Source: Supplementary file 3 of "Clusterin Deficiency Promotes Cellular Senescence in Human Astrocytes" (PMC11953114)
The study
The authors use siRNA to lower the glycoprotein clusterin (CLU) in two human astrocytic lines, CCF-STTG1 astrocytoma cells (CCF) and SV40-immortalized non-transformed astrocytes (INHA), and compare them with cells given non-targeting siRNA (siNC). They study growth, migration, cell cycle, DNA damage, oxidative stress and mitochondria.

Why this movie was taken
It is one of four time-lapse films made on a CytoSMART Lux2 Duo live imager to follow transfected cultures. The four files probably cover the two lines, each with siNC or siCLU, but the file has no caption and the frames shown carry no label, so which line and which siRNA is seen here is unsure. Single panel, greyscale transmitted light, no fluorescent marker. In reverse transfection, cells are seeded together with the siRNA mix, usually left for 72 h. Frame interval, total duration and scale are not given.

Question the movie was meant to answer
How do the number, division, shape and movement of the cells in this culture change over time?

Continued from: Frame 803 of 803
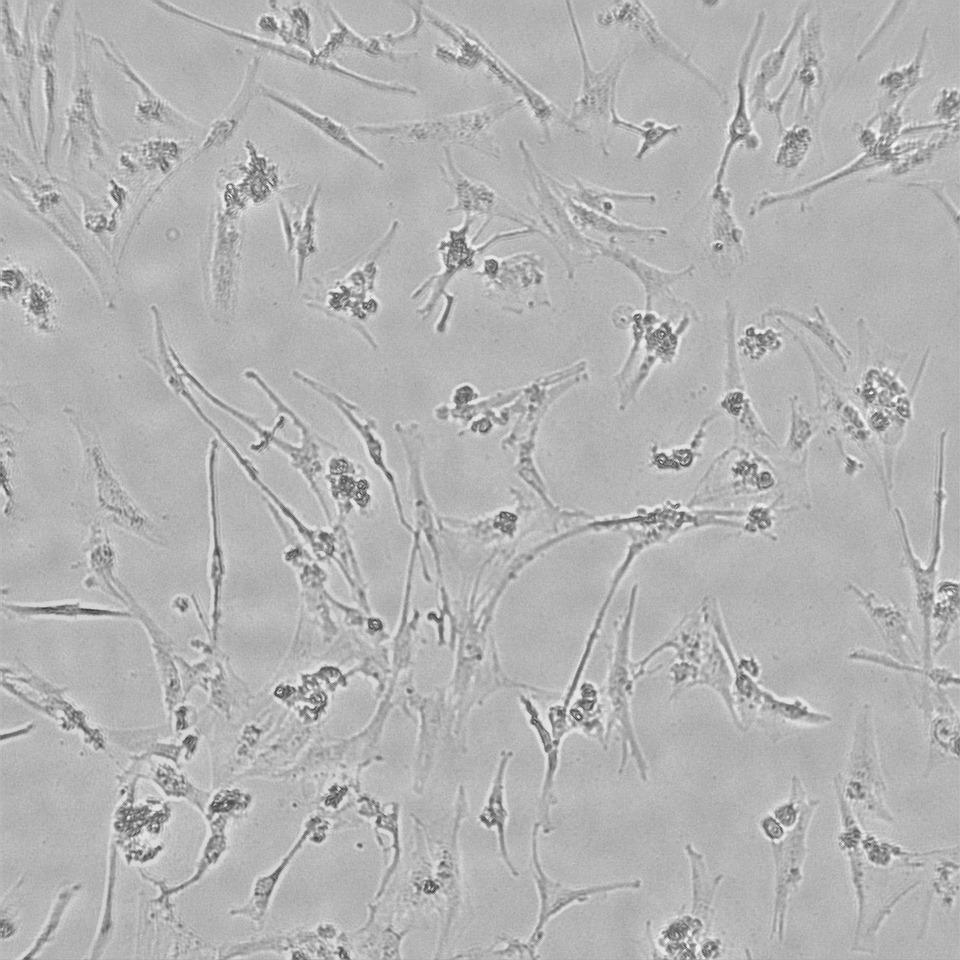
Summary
These astrocytic cells attach, polarise and then keep rebuilding a loose contractile network while some divide and others die. Rounded, detached cells fill frame 1. By frame 19 most have spread and many are elongating, as expected when integrin adhesion and actin-driven protrusion overcome cortical tension. The scene changes abruptly between frames 30 and 32, so cells cannot be followed across it. Afterwards, cells join end to end into cords, taut by frame 215, probably through actomyosin pulling between anchored ends. The cords part, recoil and re-form repeatedly: one long arm breaks by 247, the hub comes apart by 369, the long cord fails by 405 to 437, and a flatter group of cells at the hub by 573 is partly drawn back into strands by 705. Divisions recur to the last frames, most cleanly at 411 to 437, 469 to 521, 577 to 597 and 793 to 803. Other cells break down into dark granular bodies, which living cells carry across the field. At frame 803 the culture is still remodelling, with open space remaining.

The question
The movie answers much of this. Round cells become spread (frames 1 to 19), then spindle-shaped or branched, crawling slowly with sudden tail releases and exchanging contacts (215, 299, 573, 803). Division is certain, but no rate can be given because debris and field edges hide outcomes. The area covered by cells and debris stays near 41 to 45 percent from frame 35 to about 560 and reaches about 53 percent at 803, so net growth is modest; this is a rough measure, and focus changes and debris affect it. Clusterin's effect is not settled, because no file is labelled. Among the sister films, Supplementary file 4 has nearly the same length and the same early break, so it was probably recorded alongside this one; its covered area about doubles, from 31 to about 64 percent, and it becomes almost confluent. A slow and a fast culture would fit siCLU beside siNC, as clusterin silencing slows growth of laryngeal carcinoma cells [PMC4016627], but for this film that is a guess.

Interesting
First, cells divide yet the field does not fill. Several cells collapse into granular bodies and do not recover in view (frames 177 to 179, 269 to 279, 581 to 585, 633 to 637), which probably offsets divisions, together with emigration or slow cycling. Death is likely from shape, but its cause is unknown. Test with an H2B reporter and a caspase sensor, scoring every division and death in labelled siNC and siCLU cultures.

Second, living cells carry dark granular clumps (223 to 253, 301 to 369). This could be adhesion or engulfment. In other work, clusterin binds late apoptotic cells and raises their uptake by macrophages [PMC4917652], yet limits astrocyte uptake of alpha-synuclein fibrils [PMC7821254]. Carriage is fairly certain, engulfment unsure. Test with pHrodo-labelled debris, membrane dye and confocal imaging.

Third, rounding has several outcomes. Some cells divide, some fragment, and two re-spread as single cells (633 to 649, 633 to 705). Those could be contractile rounding, failed cytokinesis or mitotic slippage; confidence is low to moderate. Rounding can also unload a cord (59 to 69, 264 to 285), although at 163 to 177 the link failed first. Test with H2B and FUCCI reporters, traction force microscopy and local myosin inhibition.

